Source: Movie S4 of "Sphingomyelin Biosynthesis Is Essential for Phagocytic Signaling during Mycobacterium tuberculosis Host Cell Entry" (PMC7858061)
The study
The authors ask whether host sphingolipid synthesis matters for how macrophages and related cells take up mycobacteria. They block the pathway with drugs or gene knockouts and examine uptake, surface receptors, actin and signalling.

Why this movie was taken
It is a control for experiments on the phagocytic receptor dectin-1 that used yeast-derived zymosan particles; here live mycobacteria are used instead. A wild-type RAW264.7 mouse macrophage, with no sphingolipid block, was transfected with dectin-1-GFP (green, shows where the tagged receptor is) and exposed to Mycobacterium marinum expressing mCherry (red; looks orange-red in the frames). Bacteria were added at 25 per cell and the plate was spun briefly before imaging. Single panel, live spinning-disk confocal, one frame every 15 s; printed clock runs from 0 to 1125 s. Scale bar 5 µm. Movie S3 shows the same experiment in a different field.

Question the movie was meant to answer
Where is dectin-1 in the cell over time, and does its distribution change in relation to the bacteria?

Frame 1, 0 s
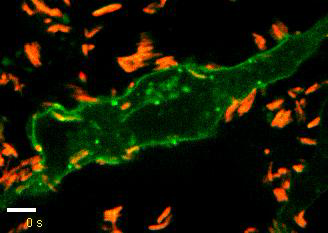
This RAW264.7 macrophage carries dectin-1-GFP, a C-type lectin receptor that binds fungal β-glucans. In other work, zymosan clusters dectin-1 at the contact site, Src-family kinases and Syk then signal through its cytoplasmic tail, and actin drives membrane around the particle. *M. marinum* has a different, lipid-rich envelope and can engage several other receptors, so it is open whether dectin-1 gathers where these bacteria touch, follows them inward, or simply travels with the membrane. The cell's sphingolipid synthesis is intact, so this is the normal behaviour.

At the clock's start, dectin-1 lines most of the plasma membrane of the elongated cell, as expected for a surface receptor. It also marks a cluster of internal puncta beside a large dark region, probably secretory or endosomal compartments next to the nucleus. Contact has already begun, helped by the spin: bacteria lie along both flanks, and many others remain free. A few rods sit just inside the outline, with receptor-bearing membrane along them, notably near the blunt end and along the lower flank. These may be in cups, membrane folds or new phagosomes; one optical section cannot show whether they are sealed in. Brighter membrane there could be receptor recruitment or just doubled membrane, and many other contacts show no obvious enrichment.

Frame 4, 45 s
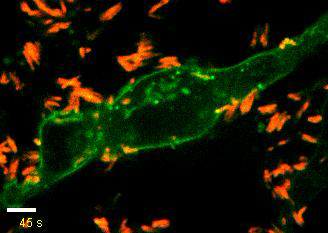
The macrophage is reshaping its surface around the bacteria within seconds, while dectin-1 stays spread along the plasma membrane instead of draining toward them. The blunt end draws inward by 1–2 µm and its lower margin straightens, probably through actomyosin-driven retraction. A bacterial group on that lower flank, bordered by receptor-bearing membrane at first, now lies outside the smoother edge with little dectin-1 around it. Those bacteria were therefore probably in a fold or shallow cup, not a sealed phagosome, although drift out of the optical plane could contribute.

The rod in the upper corner of the blunt end keeps dectin-1 membrane alongside it throughout, consistent with a persisting pocket or early phagosome. New signal overlap appears at a rod tip on the opposite flank and at bacteria beside the far extension, which could be local recruitment or membrane curling over them. The large clumps touching the upper flank gain no comparable rim, so contact alone does not gather the receptor. The internal dectin-1 cluster stays in place.

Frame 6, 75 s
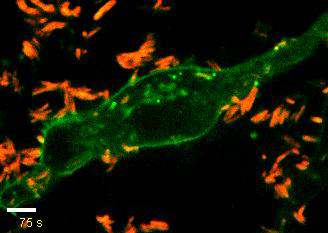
The macrophage keeps remodelling its membrane around the bacteria, but most dectin-1 remains spread along the surface and in the internal cluster, with no cell-wide shift toward them. In the upper corner of the blunt end, two parallel receptor-bearing membranes merge into one thick, ruffled band and the rod between them disappears from view. My earlier reading of a persisting pocket or early phagosome is therefore weaker: a fold may have flattened, or the rod may have left the optical plane.

The overlap at the rod tip on the opposite flank also fades, so it was not stable recruitment. By contrast, the rod just beneath the upper membrane keeps its overlap, with a bright dectin-1 punctum at one end, and another punctum stays at the tip of a large bacterial group on the lower flank. These could be local receptor clusters or vesicles nearby. Beyond the blunt end, membrane now forms a clearer rounded lobe with bacteria at its base, probably a protrusion spreading among them.

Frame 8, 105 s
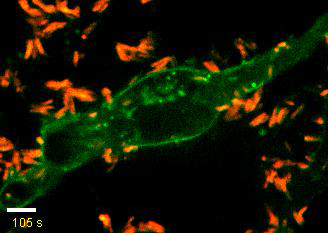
The macrophage keeps its surface moving against the bacteria, while dectin-1 still travels with the membrane rather than concentrating at contacts. A rod that stood on the upper flank tips flat against the membrane and then fades, leaving no receptor-rich cup. Nearby, another short bacterial group comes to rest end-on at a diffuse dectin-1 patch. The bright punctum beside it is gone, and smaller puncta appear deeper, perhaps from vesicle movement, though I cannot link them.

On the lower flank, the punctum at the tip of the large group stays just inside the cell edge as the bacteria shift away. It therefore looks more like a vesicle or membrane fold than a receptor cluster bound to them. The rod beneath the upper membrane still has its punctum, making it the steadiest association. A small receptor-bearing spike points toward bacteria newly arrived beside the far extension, possibly a probing protrusion. The lobe beyond the blunt end broadens, and most bacteria at its base leave view; uptake cannot be inferred from that.

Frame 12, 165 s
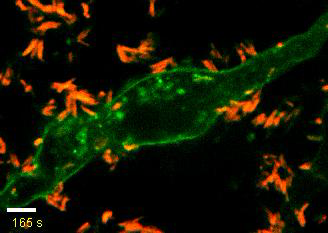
The macrophage draws in its blunt end again while its internal dectin-1 compartments rearrange, and most surface receptor still follows the membrane. The blunt end's upper corner pulls in mainly after 150 s, and its face slants into the neighbouring lobe, probably through cortical contraction. Bacteria at that junction gain bright dectin-1 overlap, reduced to a small bright patch by 165 s. This may be brief local enrichment, or membrane folding in the notch.

Bright receptor-bearing puncta appear inside the blunt end from about 150 s, and another brightens beside the nucleus, as the original cluster becomes sparser. Endosomes or secretory vesicles may be moving, but a small shift in the optical plane could also reveal them. They do not outline bacteria.

The rod beneath the upper membrane loses its end punctum but now has dectin-1 along both sides, consistent with a close-fitting pocket or phagosome, though closure is unproven. The lower-flank punctum vanishes while its bacteria remain, so it was not a stable contact cluster.

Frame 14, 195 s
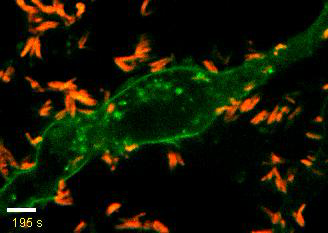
The macrophage keeps most dectin-1 along its plasma membrane, but brief, local enrichments now appear beside two bacteria. Next to a rod at the lower margin of the far extension, a bright dectin-1 spot appears between 180 and 195 s. Over the same step, the rod beneath the upper membrane exchanges its two-sided outline for a compact spot at one end, which weakens the pocket or phagosome reading. Receptor clustering, vesicle arrival or a membrane fold could each explain these spots.

Elsewhere, a short rod in the neck beside the nucleus lies inside the cell outline without a bright rim, though dectin-1 puncta sit nearby; if it is internalised, the receptor does not coat it strongly. Bacteria standing on the extension's upper flank tip flat against it without gaining a rim. The lower membrane forms a short spur facing newly arrived bacteria, perhaps a small ruffle. Internal puncta become smaller and more separate, probably through vesicle movement or a focal shift.

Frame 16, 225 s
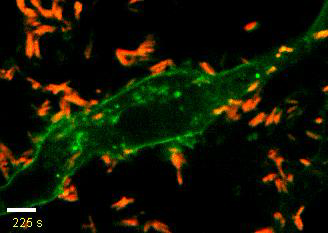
The macrophage keeps moving membrane and vesicles while dectin-1 shows no lasting build-up on bacteria. The bright spot beside the rod in the far extension separates from it and moves about 2 µm along and into the extension, mostly within 15 s, while a rod remains at the margin. The spot therefore behaves more like a mobile vesicle than a receptor cluster held on the bacterium. The rod beneath the upper membrane also loses its compact spot, leaving diffuse overlap.

The short rod in the neck shifts about 2–3 µm toward the blunt end, mainly after 210 s, and stays inside the outline without a dectin-1 rim. This is consistent with a phagosome that holds little receptor, though a deep fold is possible. A second, dimmer unrimmed rod, faintly present since about 180 s, lies inside the blunt end's lower margin, below puncta that gather into a brighter streak.

The lower spur widens into a dectin-1-bearing ruffle toward the adjacent bacteria, probably driven by actin. Faint haze reaches them, but no closed cup is visible.

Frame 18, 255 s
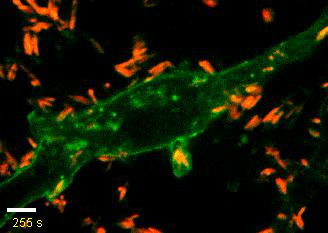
The macrophage now engulfs a whole bacterial group: the dectin-1-bearing ruffle on its lower flank develops into a phagocytic cup. Membrane covers the near part of the group by 240 s, while a rod still projects beyond it. By 255 s a pouch about 6 µm long surrounds the group and stays joined to the cell by a narrow neck. Actin polymerisation probably drives this rapid advance, as in other phagocytic cups. Dectin-1 outlines the pouch at roughly plasma-membrane brightness, so it may simply travel with the advancing membrane; its presence does not show that it triggers uptake. The outline looks continuous in this plane, but sealing above or below is unproven.

The blunt end also pushes a broad, receptor-bearing lobe outward among the bacteria beside it, reversing its earlier retraction. On the lower flank nearby, a rod gains dectin-1 along its sides by 255 s, suggesting a second cup or fold. The neck rod dims and remains unrimmed, and the mobile spot in the far extension fades or leaves focus.

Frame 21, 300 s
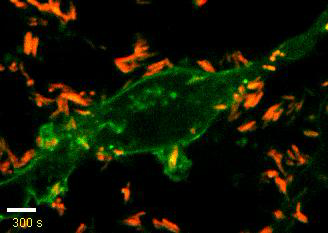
The macrophage broadens its phagocytic cup on the lower flank into a ruffled lobe, while dectin-1 continues to move with the membrane. The lobe widens from about 3.5 to 5.5 µm, mainly after 270 s, and its narrow neck spreads as the enclosed bacteria line up as one rod pointing toward the cell. Actin-driven ruffling probably continues around them. Dectin-1 covers the larger lobe at about the same mean brightness as before, instead of concentrating at the bacterial surface, which fits added or folded membrane better than selective recruitment. Sealing and inward transport are not evident.

The blunt end withdraws its outer lobe, reversing the last advance. By 285 s it bears a rounded, receptor-lined structure with bacteria at its base, perhaps a cup or a curled ruffle. Ruffles also grow around the rod further down the lower margin, supporting a second cup there.

Inside, dectin-1 puncta near the nucleus give way to a curved, tubule-like streak, suggesting endosomal remodelling. The far extension thins beside several bacteria, without rimming them.

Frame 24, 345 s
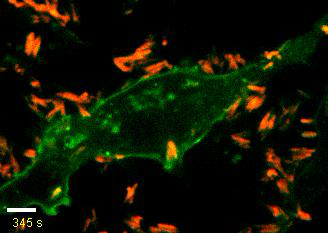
The macrophage now draws its phagocytic cup back toward the cell body with the bacteria still in it. Between 315 and 345 s the ruffled lobe on the lower flank shrinks to about half its area and narrows from about 5.5 to 4 µm, while the rod inside moves 1–1.5 µm inward and crosses the line of the cell edge. Ruffle withdrawal and actomyosin contraction probably drive this. Dectin-1 is brightest at the outer tip, where membrane bunches, not along the whole rod, so collapsed membrane explains it better than recruitment. Closure remains unproven.

At the second uptake site, on the lower margin beyond the blunt end, the ruffles smooth and leave a rod 1–2 µm inside the outline. Its persistent dectin-1 overlap fits a tight phagosome or deep cup that keeps some receptor.

The rounded structure on the blunt end collapses by 330 s, favouring a transient ruffle; bright loops then form nearby, without clear bacteria inside. The tubule-like streak resolves into puncta, suggesting endosomal fragmentation or a focal shift.

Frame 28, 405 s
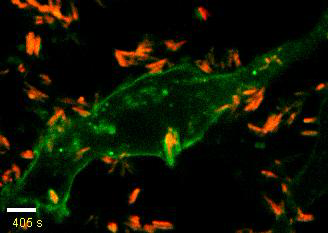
The macrophage carries the bacteria in its lower-flank cup deeper. Between 345 and 405 s they advance steadily, about 1.5–2 µm into the cytoplasm, while the receptor-bearing tip of the cup stays at the cell edge. By 405 s, dectin-1 lines both sides of the group, as expected for plasma membrane drawn into a deep, narrow pocket. Actin-driven cup closure and contraction are likely causes. The bright tail at the edge suggests the pocket has not pinched off, though one plane cannot settle this.

At the second uptake site, the rod pivots inside the outline and keeps its dectin-1 overlap as the margin smooths and ruffles again, strengthening the tight-compartment reading. A dim rod inside the blunt end, most likely the one seen there at 225 s, sharpens but remains unrimmed, so its fading in between was probably focal. The original neck rod, lost from about 270–285 s, does not return.

The far extension widens around several small bacteria, bringing them inside its outline without strong rims. In the blunt end, bright loops disperse, while puncta beside the nucleus gather into a streak by 405 s, suggesting continued endosomal traffic.

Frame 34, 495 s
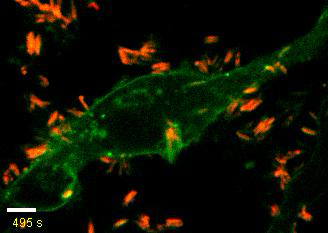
The macrophage is rounding up the lobe beyond its blunt end and carrying the rod at the second uptake site along with it. A receptor-bearing ruffle spreads past the rod at about 435–450 s, then withdraws, and by 480–495 s the margin is a smooth arc pinched at its base. Local protrusion followed by cortical contraction probably drives this. The rod turns and shifts about 2.5 µm to the lobe's edge, bordered for most of this time by an almost complete dectin-1 outline at least as bright as the plasma membrane. That persistence fits a tight compartment retaining receptor, but the rod is now so close to the margin that I cannot tell an open pocket from a sealed phagosome.

The lower-flank cup nearly stalls: its bacteria advance only about 1 µm, and its receptor-lined base spreads but stays joined to the surface, arguing against completed pinch-off.

A larger bacterial group settles on the blunt end's upper flank from about 450 s without gaining a clear dectin-1 rim, so contact still does not reliably recruit it. The unrimmed rod inside the blunt end fades from view, while the streak beside the nucleus breaks into puncta, consistent with continuing endosomal traffic.

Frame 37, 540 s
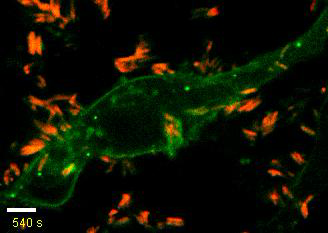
The macrophage now carries the rod at the second uptake site away from the surface. The rod travels about 4 µm toward the cell body, roughly half of it in the first 15 s, and ends 1.5–2 µm inside the lobe's margin. This is the best evidence yet for an internal phagosome, probably carried by microtubule motors or cortical flow, though a deep pocket remains possible. Dectin-1 around it becomes patchier, strongest at one end by 540 s, but its average level does not fall, so receptor is more likely redistributing or arriving with other membrane than being lost.

Across the lobe, another rod appears just inside the membrane from 510 s, with a bright dectin-1 punctum at its tip; this could be a vesicle or local cluster.

The lower-flank group advances about 1 µm further, yet its receptor-lined base still reaches the surface. Bacteria regrouping on the blunt end's upper flank gain no rim. In the far extension, a thin chain extends inward from the margin with partial dectin-1 overlap, while bright puncta elsewhere, away from bacteria, fit endosomal traffic.

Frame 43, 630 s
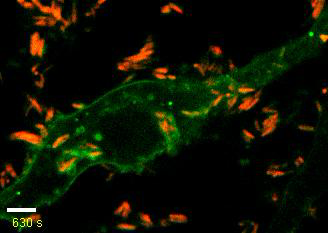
The macrophage gathers several bacteria into a dectin-1-rich membrane cluster beside the nucleus. Dectin-1 outlines the rod from the second uptake site at 570 s, at about 1.7 times the plasma-membrane brightness. From 585 s, more rods appear on its nuclear side, joined by patchy, receptor-bearing membrane that persists to 630 s. These may be neighbouring phagosomes meeting endosomes, or a folded surface invagination; the new rods could have entered from another plane.

The rod across the lobe leaves its tip punctum behind, which therefore behaved like a vesicle. The rod travels about 5 µm toward the neck and slightly inward without a bright rim, so a receptor-rich coat does not mark every bacterium that appears internal.

The rounded lobe stretches into a tapered extension after 585 s, probably through renewed actin-driven protrusion. The lower-flank group advances about 1 µm, still joined to the edge. From 600 s, small rods overlap the far extension, inside or on top, without consistent rims.

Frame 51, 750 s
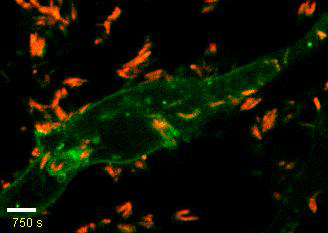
The macrophage keeps its dectin-1-rich cluster beside the nucleus, but the receptor is strongest between the bacteria rather than around each one. The rod from the second uptake site pivots into a V with a neighbour by about 645–675 s, and both lose their complete outline. By 750 s a bright patch lies between this pair and the rods nearer the nucleus. Converging endosomes or folded membrane fit better than receptor held on bacteria. From about 675 s a rounded, receptor-lined vesicle without bacteria sits alongside, perhaps a macropinosome.

The unrimmed rod that had crossed the lobe shifts about 4 µm back toward the margin, so my reading of it as internal is less secure; a surface fold is possible.

The blunt end's upper corner flattens, then from about 735 s pushes a receptor-bearing ledge beneath a large bacterial group, a possible new cup. The lower-flank cup stalls, its base still reaching the edge. Most small rods overlapping the far extension leave view by 675 s, making stable uptake there doubtful.

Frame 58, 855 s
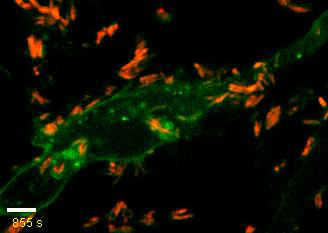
The macrophage pushes its blunt end outward around a bacterial group, supporting my suggestion of a new cup there. A receptor-bearing projection extends beneath the group by 810 s, then rounds into a broad lobe that lies under and beyond it by 855 s, probably through actin polymerisation. The bright dectin-1 first seen at the contact fades as this happens, leaving the receptor along the advancing edge rather than on the bacteria. The next bacterial chain folds flat against the upper flank by 810 s without gaining a rim.

At the lower-flank cup, the inner rod swings further sideways, and by 840 s dectin-1 gathers in a compact, rounded patch beside it. Cup membrane may be folding or pinching inward, but a faint link to the surface remains. The cluster beside the nucleus keeps its receptor-rich centre; its bacteria-free vesicle is no longer distinct.

From 825 s, bacteria lie across the far extension, where the receptor-marked outline thins, through narrowing or lifting from focus.

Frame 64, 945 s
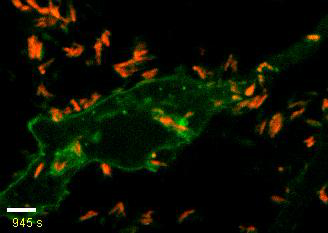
The macrophage fails to engulf the group at its blunt end. The lobe spreads further and curls into a receptor-bearing hook by 900–915 s, then collapses to a sharp corner by 945 s, leaving the bacteria outside on thin, smooth membrane. My new-cup reading was therefore too generous; this was probably an actin-driven ruffle that failed to close and withdrew. More bacteria crowd along that upper flank, and dectin-1 still forms no rim.

On the opposite margin, the spikes beneath the nucleus give way to a notch. By 945 s dectin-1 is bright under the rod lying there, suggesting a shallow new cup or simply folded membrane.

The rods in the older lower-flank cup line up end to end and shift about 2 µm toward the far extension. Their compact dectin-1 patch stays alongside, and receptor-bearing membrane still reaches the cell edge, so pinch-off remains unproven.

In the cluster beside the nucleus, the bright centre between bacteria fades while receptor still borders the V-shaped pair, suggesting membrane redistribution or a focal shift.

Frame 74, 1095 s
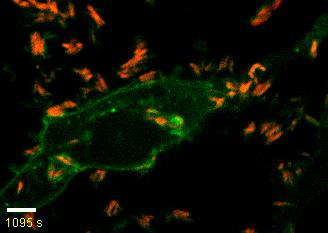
The macrophage holds a rounded, dectin-1-rich vesicle about 1.5–2 µm wide against the rods at the inner end of its older lower-flank cup. The compact receptor patch keeps its size and stays about three times as bright as the plasma membrane. By 1095 s a rod curves over its inner face, but the receptor still fills the vesicle rather than ringing bacteria. A receptor-rich endosome or macropinosome, or cup membrane folded into a ball, fits better than a phagosome around a rod. A second patch still bridges from the rods to the nearby cell edge, and the rods themselves lack an equally strong rim.

At the cluster beside the nucleus, diffuse signal resolves after 1065 s into thin membrane around the rods, meeting the lower margin at one corner. That favours a surface-connected fold, although a focal shift may contribute.

The blunt end retracts about 2.5–3 µm, more than half of it by 975 s. Several bacteria peel off its upper flank from about 1005 s while others stay, without receptor rims, so contact here is partly reversible. In the notch beneath the nucleus, ruffles flatten and the rod largely disappears, weakening my new-cup suggestion.

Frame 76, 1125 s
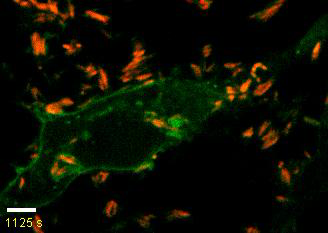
The macrophage ends the movie still reshaping membrane around bacteria, with most dectin-1 along its surface and in internal compartments. At the older lower-flank cup, the rounded vesicle remains filled with receptor, with rods along its sides and a second receptor-bearing patch still bridging toward the edge. Its persistence beside the rods, without enclosing one, suggests a dectin-1-rich compartment near the cup rather than the bacteria's own phagosome, though contact or fusion cannot be excluded.

The blunt end's upper corner pushes a small ruffle about 1.5 µm outward beside its bacterial group, probably by actin polymerisation, without enclosing it. A thin rod comes to lie along the upper flank without gaining a bright rim, and an arched bacterial chain across the far extension has none either. The V-shaped pair beside the nucleus keeps its receptor-bearing surround, now mostly no brighter than nearby plasma membrane.

Across the movie, dectin-1 enrichment near bacteria is local, variable and often explicable by membrane folding. Many contacts never recruit it, and some bacteria that appear internal lack a rim. This one cell shows no consistent redistribution toward *M. marinum*, though it cannot exclude a role for dectin-1.

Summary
This macrophage takes up *M. marinum* through changing ruffles and cups, probably driven by actin, and dectin-1 largely travels with that membrane. At 0 s the receptor lines the surface and fills puncta beside the nucleus. Early contacts gain only brief enrichments (0–225 s). At 240–255 s a receptor-bearing cup engulfs a bacterial group on the lower flank, at about plasma-membrane brightness. It contracts by 345–360 s and carries the bacteria deeper by 405 s, although receptor-bearing membrane still reaches toward the surface at the end. At a second site, a rod with an almost complete dectin-1 outline moves about 4 µm toward the cell body (495–540 s) and joins other rods in a receptor-rich cluster beside the nucleus (570–630 s), which may be phagosomes or a surface-connected fold. At the blunt end, a ruffle extends around bacteria (810–855 s) but collapses by 945 s, leaving them outside. From about 840 s to the end, a bright dectin-1 vesicle sits against the rods of the lower-flank cup without enclosing them, while the cluster beside the nucleus fades to about membrane brightness and many surface bacteria have no rim.

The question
The movie answers this partly. Dectin-1 stays mainly on the plasma membrane and in internal compartments. Its distribution changes locally near bacteria: it lines the lower-flank cup (255–405 s), surrounds the rod at the second site (405–570 s, about 1.7 times membrane brightness at 570 s), and is bright between the clustered rods (600–855 s). Most other contacts gain no stable rim; on the crowded upper flank (495–1095 s), membrane under bacteria is about as bright as bare membrane, so contact alone is not enough. Folded membrane could account for many bright sites, because no general membrane marker is shown, and free bacteria also give some signal in the dectin-1 channel, so overlap alone is weak evidence. The companion field (Movie S3) does show receptor-lined, hollow compartments around bacteria, so rims can form and be resolved. In other work, mouse dectin-1 recognises a mycobacterial α-glucan, yet macrophages lacking it take up *M. tuberculosis* normally [PMC7618678], and blocking it does not reduce *M. abscessus* uptake [PMC10341562]. One optical plane cannot prove closure, and one cell cannot show whether dectin-1 drives uptake.

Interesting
1. Similar ruffles have different outcomes: the lower-flank cup retains its bacteria, whereas the blunt-end ruffle collapses by 945 s. Group size, adhesion or signalling may decide. I am confident of the outcomes but not the cause. Image actin and PI(3,4,5)P3 reporters in 3D while varying clump size.

2. Rods that appear internal differ in receptor: the second-site rod is outlined, while the neck rod (195–240 s), a separate rod inside the blunt end (about 180–480 s) and the rod crossing the lobe (by 630 s) lack bright rims. This could reflect different entry receptors, receptor removal or incomplete uptake. My confidence is low to moderate. Combine inside/outside bacterial staining with a membrane marker and Rab5 or LAMP1.

3. The bright vesicle beside the lower-flank rods is about three times as bright as the plasma membrane, stays 1.5–2 µm wide for almost five minutes and contains no visible rod. It might be folded cup membrane, or an endosome that removes receptor from the cup or delivers it. I am confident that it persists and is filled, but not of its origin. Photoactivate surface dectin-1, track it in 3D with a fluid-phase dye, and perturb VAMP3-dependent recycling.

